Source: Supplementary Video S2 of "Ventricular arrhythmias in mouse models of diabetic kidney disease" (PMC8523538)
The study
The authors use optical mapping on isolated, Langendorff-perfused mouse hearts to examine electrical behaviour in two models of diabetic kidney disease, one genetic (Lepr db/db eNOS-/-, called 2KO) and one induced by high fat diet plus low dose streptozotocin, compared with wild-type mice.

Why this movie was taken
It shows electrical activity over the surface of one 2KO heart, apparently recorded without pacing; Video S1 is a comparison recording. Hearts were stained with the voltage-sensitive dye di-4-ANEPPS, with blebbistatin to suppress contraction. The mapped area is the anterior right/left ventricular surface, in a 10 x 10 mm field. There is one panel: a greyscale view of the heart with a red overlay, presumably marking electrically activated (depolarised) tissue, though the paper does not define the colour. The camera acquired at 2000 Hz; the clock printed in the frames runs from 27 to 721 ms, so playback is greatly slowed. No scale bar is visible.

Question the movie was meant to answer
Where does electrical activity appear on this heart's surface, how does it travel, and how does it repeat over time?

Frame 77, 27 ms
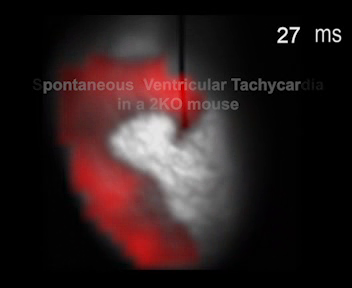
This is the ventricular muscle of an isolated 2KO mouse heart, a sheet of myocytes coupled by gap junctions and kept alive by coronary perfusion. Normally the sinus node's impulse passes through the AV node and the His-Purkinje network, which delivers it to both ventricles almost together. Sodium current then drives each myocyte's upstroke, potassium currents repolarise it, and refractoriness stops the wave from turning back. Di-4-ANEPPS in the membranes reports voltage, while blebbistatin blocks myosin so that contraction does not distort the signal. The experiment asks whether diabetic kidney disease leaves this muscle able to sustain an abnormal rhythm without pacing; the authors' title calls it spontaneous ventricular tachycardia.

At 27 ms the ventricles are electrically divided. If the overlay marks depolarisation, a curved band of myocytes is active across the base and down one flank to the apex, probably the right ventricular side, while the central anterior wall and opposite flank are unmarked. The fade-in shows how the band formed. At about 9 ms the right base, the centre and the lower left flank are active; the centre then recovers while one arm runs down the right edge and another crosses the apex, and they meet on the lower right wall by about 25 ms. A sweep lasting about 20 ms argues against delivery by healthy Purkinje fibres, but an ectopic focus or a re-entrant circuit could produce it. The weaker stretch between the band's basal and lower parts is probably further into repolarisation.

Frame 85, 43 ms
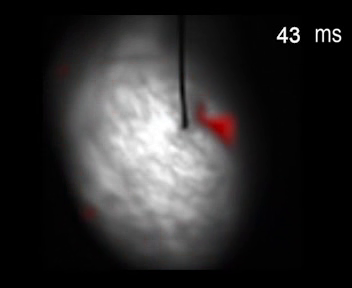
The ventricles are recovering from one activation and the next is already starting. From 27 to 37 ms the marked band shrinks outward from the central anterior wall and breaks into basal and lateral-apical islands. It parts first along its weaker stretch, which suggests those myocytes were further into repolarisation. No activation enters the central wall, so this looks like a recovery tail rather than an advancing front. Clearance within about 10 ms fits mouse myocytes, whose strong transient outward and other potassium currents are known to end the action potential quickly.

Between 39 and 41 ms, myocytes at the opposite basal flank, probably left ventricular, become marked, and by 43 ms that patch is larger and stronger while the rest is almost silent. The patch is first established at the outer lateral margin of the mapped muscle and then spreads inward. A remnant of the basal band lingers nearby, so residual activity could be re-exciting recovered muscle, but the inward direction fits better with a wave arriving from the unseen lateral or posterior wall. A focus near that margin would look the same so far.

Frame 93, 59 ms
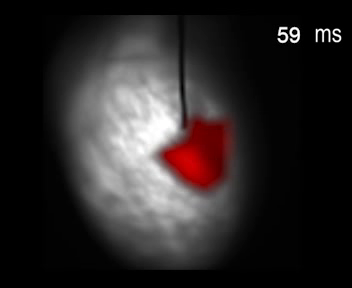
One wave fills the left basal flank, halts at its midline border, and then breaks out toward the central anterior wall, while the rest of the visible ventricle stays unmarked. The earlier remnants on the opposite flank are gone by 45 ms, and the new patch grows toward the apex and midline until 49 ms. From 49 to 55 ms its edge gains no ground and its signal weakens; a small bulge then pushes inward by 57 ms and widens by 59 ms. Myocytes at this advancing edge give the strongest signal and those behind toward the base are fading, as expected for fresh depolarisation followed by repolarisation.

If the view spans about 10 mm, the wave crosses the flank at roughly 0.3 to 0.4 m/s, close to the 0.35 m/s across fibres and 0.6 m/s along them measured in perfused mouse ventricle [PMC11221810]. The delay therefore lies mainly at one border rather than throughout the flank. It suggests incompletely recovered or poorly coupled muscle ahead, perhaps fibrotic, or too little current from the small active patch to excite the larger wall. Focus and re-entry both remain possible.

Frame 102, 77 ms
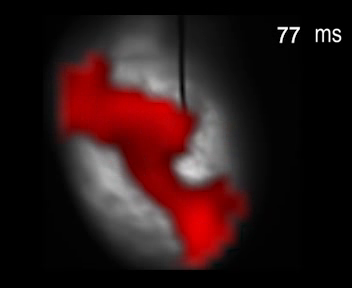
The left-flank wave has split into two arms that turn away from each other, a pattern that fits re-entry but can also follow a focus spreading into unevenly recovered muscle. From 59 to 67 ms activation stretches into an oblique band across the anterior wall, perhaps along the faster-conducting fibre axis, while myocytes behind it on the left basal flank recover. One arm then runs down the left side to the apex. The other swells in the central wall and turns toward the base, its strongest signal now facing the recovered flank. The first bridge between them fades and has parted by 73 ms; its myocytes stay silent afterwards, as expected from repolarisation behind the front. By 77 ms the arms are joined again through muscle nearer the apex that is activated for the first time in this beat.

Across the lower right wall the front advances little, so those myocytes, among the last to be active in the previous beat, may still be refractory or poorly coupled; fibrosis is possible but not visible. A separate patch appears at the right basal edge at 65 ms and merges with the central wave by 75 ms, probably a wave arriving from the unseen posterior or deeper muscle. Re-excitation of the left flank would be needed to show a closed circuit.

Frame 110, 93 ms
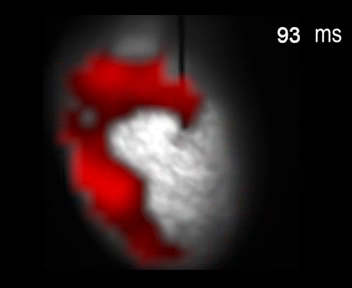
The two arms have travelled round the central anterior wall from opposite ends and merged on the right flank, returning the ventricles to almost the pattern seen at 27 ms. The apical arm sweeps across the apex into the lower right wall, while the basal arm spreads along the base and, from about 83 ms, sends a branch down the right edge. They join by 91 ms. Colliding fronts should extinguish there, since each meets refractory myocytes. Behind them the central link repolarises and parts by 87 ms, leaving recovered muscle enclosed by a C-shaped band.

The lower right wall is therefore excitable; the earlier stalled front fits temporary refractoriness or slow conduction better than permanent block.

If 93 ms matches 27 ms, one cycle takes about 66 ms, roughly 900 beats per minute, a tachycardia rate. The basal arm's tip now borders the recovered left basal flank where the last wave appeared, as a figure-of-eight circuit would predict, but that flank has not yet re-excited, so a repeating focus is not excluded.

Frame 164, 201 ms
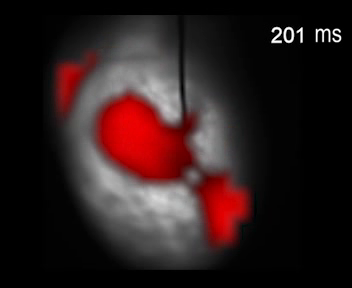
The ventricles are sustaining a regular tachycardia whose beats alternate between two forms. The left basal flank, silent at 93 ms, fires at about 107 and 172 ms, 65 ms apart, near 920 per minute. The C-shaped band returns each cycle, but around 160 ms its basal arm has a stronger tip and the lower right wall is better filled than at 93 ms, more like 29 ms. The fainter, broken band at 135 ms and the larger central wave at 201 ms also belong to successive, differing beats. Central myocytes stay marked for about 18 ms in one and 10 ms in the other. Alternans occurs in isolated mouse hearts paced at similar intervals [PMC4887808]; incomplete recovery or calcium cycling probably causes it.

Each flank wave starts at the outer lateral margin and moves inward. Before 105 ms the basal arm had faded without strongly reaching this muscle; before 171 ms its tip came close and left a remnant. The next wave therefore seems not to depend on the visible arm and probably arrives from the unseen lateral or posterior wall, through a circuit or a focus there.

A structure above the ventricular base activates once, from 169 to 177 ms, while staying silent in the neighbouring beats. It is probably atrial muscle on its own rhythm, though outflow muscle is possible.

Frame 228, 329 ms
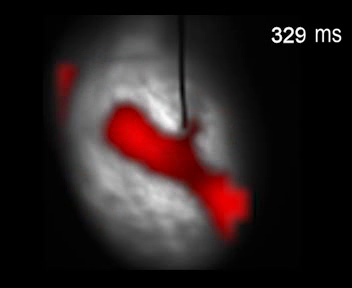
The tachycardia is holding its rate: about two more cycles have passed, with the left basal flank firing near 238 and 303 ms. The two-beat alternation persists. The oblique band is weaker and narrower at 263 ms than at 329 ms because these are opposite members of the pair; 263 ms resembles 133 ms, and 329 ms resembles 199 ms. The smaller central wave than at 201 ms mostly reflects a slightly earlier phase of the same kind of beat. Alternate beats also send the basal arm different distances: its tip is weak near 223 ms and strong near 291 ms, yet the flank fires on time after both.

At 235 ms the new wave begins as an isolated spot at the lateral margin, after the arm beside it has faded. At 301 ms a small remnant is still nearby, but the margin again leads, and almost all visible muscle is silent. Surface muscle alone is therefore not seen to relay one cycle into the next; unseen lateral or posterior muscle probably carries the return path or contains a focus.

The front again waits at the flank's midline border, from about 307 to 317 ms, whereas the lower wall fills between 271 and 279 ms, probably from both the central wave and the apical arm. This favours a local delay, perhaps from poor coupling or incomplete recovery.

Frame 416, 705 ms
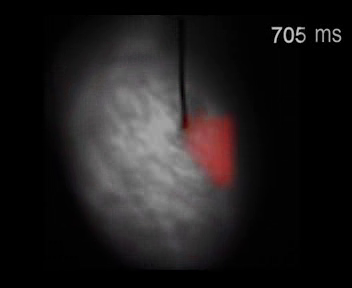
The tachycardia has continued without a break, and the same left basal muscle is launching another wave. The flank fires at about 368, 434, 499, 564, 629 and 695 ms, so the cycle stays near 65.3 ms. The alternation also persists: central myocytes remain marked for about 8 to 10 ms in one beat and 18 to 20 ms in the next. Such stable timing with alternating recovery fits either a fixed circuit or a regular focus near the lateral margin.

The structure above the ventricular base activates again from 583 to about 591 ms, about 414 ms after its first activation. That interval is not a whole number of ventricular cycles, and ventricular timing does not shift. If this tissue is atrial, as is likely, the atria and ventricles are dissociated, which supports an arrhythmia generated in the ventricles; the tissue itself is not identified by a marker.

Between 697 and 703 ms the flank wave spreads toward the apex and midline by up to about 1.5 mm, then stops at the midline border by 705 ms. This repeats the earlier local delay, perhaps from weak coupling or incomplete recovery ahead. The weaker signal is not failing depolarisation, because the whole picture and its clock are fading together.

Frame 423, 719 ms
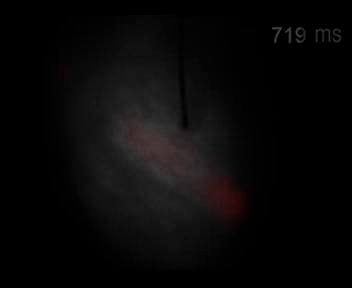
The wave pauses at the edge of the left basal flank, then breaks out and runs obliquely across the anterior wall, as it did at 57 to 65 ms. From 705 to 709 ms the active region gains no ground while its signal weakens, a hesitation also present in the earlier beats. At 711 ms myocytes at its midline corner fire. By 719 ms activation reaches the central wall and the lower left flank, roughly 2 mm in 8 ms if the field is 10 mm. This speed-up fits current from a small group of cells struggling to excite a larger mass, then conducting more easily, perhaps along fibres.

The basal flank repolarises behind the front, beyond the overall fade. A faint right basal patch may also be returning. The match to 65 ms, 654 ms earlier, fits ten cycles of about 65 ms; an even number also brings back the same member of the alternating pair. Re-entry through unseen muscle and a regular focus both remain possible, and termination is not seen.

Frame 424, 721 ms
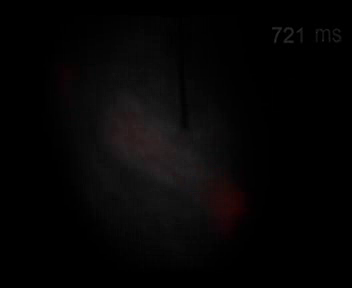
The wave is again dividing into two arms, so the tachycardia is still running when the recording ends. In 2 ms the myocytes of the lower left flank pass activation a little further toward the apex. The central wall stays active, with its strongest signal shifting slightly toward the right side. The link between these regions weakens relative to both ends, as it did from about 67 ms. This is probably the same early-activated muscle repolarising as the fronts leave it, although the fade and compression make its exact edge unreliable.

The right basal patch, only suspected at 719 ms, is now clearer despite the darkening picture. It is separated from the central arm by unmarked muscle, so it probably arrives again from the unseen posterior or deeper wall rather than across the surface.

Delayed exit, splitting and return on a cycle of about 65 ms fit stable re-entry, but each return starts at the lateral margin of the mapped muscle. Without maps of the lateral, posterior and deep muscle, the circuit is not proven, a regular focus remains possible, and fibrosis is only a candidate cause of the delay.

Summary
The ventricular myocytes of this isolated heart sustained a regular tachycardia throughout the recording. The left basal flank fired every 65.3 ms (about 920 per minute), from 42 to 695 ms, with the last wave still spreading at 721 ms.

In each cycle, activation enters at the flank's outer lateral margin, moves inward, waits about 6 to 10 ms at its midline border (49–55 ms, again 705–709 ms), then breaks out obliquely across the anterior wall. It splits into a basal and an apical arm, which merge on the right flank by about 91 ms. The basal arm approaches the flank strongly only on alternate beats, yet the next wave always appears on time.

Gap junction current probably carries each wave, with repolarisation behind it restoring excitability. Re-entry completed through unseen lateral, posterior or deep muscle would explain this, and so would a regular focus near the lateral margin. Termination is not seen.

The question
The movie answers this partly. If the overlay marks depolarisation, where and when surface activity occurs is clear: the left basal flank fires first on the visible wall, followed by the central wall and lower left flank, with a separate right basal patch (65, 201, 721 ms). The route ends in a C-shaped band (27, 93, 159 ms). It repeats every 65 ms, and its exact form repeats every second beat, about 131 ms.

The mechanism is less clear. Almost all visible muscle is silent near 301 and 431 ms, so the link between cycles is not seen on this surface. In the wild-type comparison, sinus beats about 185 ms apart activate nearly the whole mapped surface within about 4 ms. One heart of each kind cannot show that diabetic kidney disease caused this rhythm.

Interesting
1. Beats alternate strictly, and regions alternate out of step: the left basal flank is stronger when the lower left flank is weaker. Alternating recovery or calcium release could cause it. Sure of the pattern, unsure of the cause, since overlay scaling could exaggerate it. Test: raw voltage traces with simultaneous calcium mapping.

2. A structure above the ventricular base activates only twice, from 169 and 583 ms. The 414 ms interval is about 6.3 ventricular cycles, without any shift in ventricular timing. It is probably atrial muscle dissociated from the ventricles. Moderately sure. Test: atrial electrograms and mapping of the atria.

3. Exit from the left basal flank is delayed at the same border in every beat, then accelerates. A small group of cells may be struggling to excite a larger mass, through poor coupling, fibrosis or incomplete recovery. A thin probe, perhaps an electrode, touches the heart near this border, but the waves start at the lateral margin, and a similar probe is present on the wild-type heart in sinus rhythm. Fairly sure of the delay, unsure of the cause. Test: conduction maps during slow pacing, repeated with the probe moved, then connexin-43 and collagen staining there.

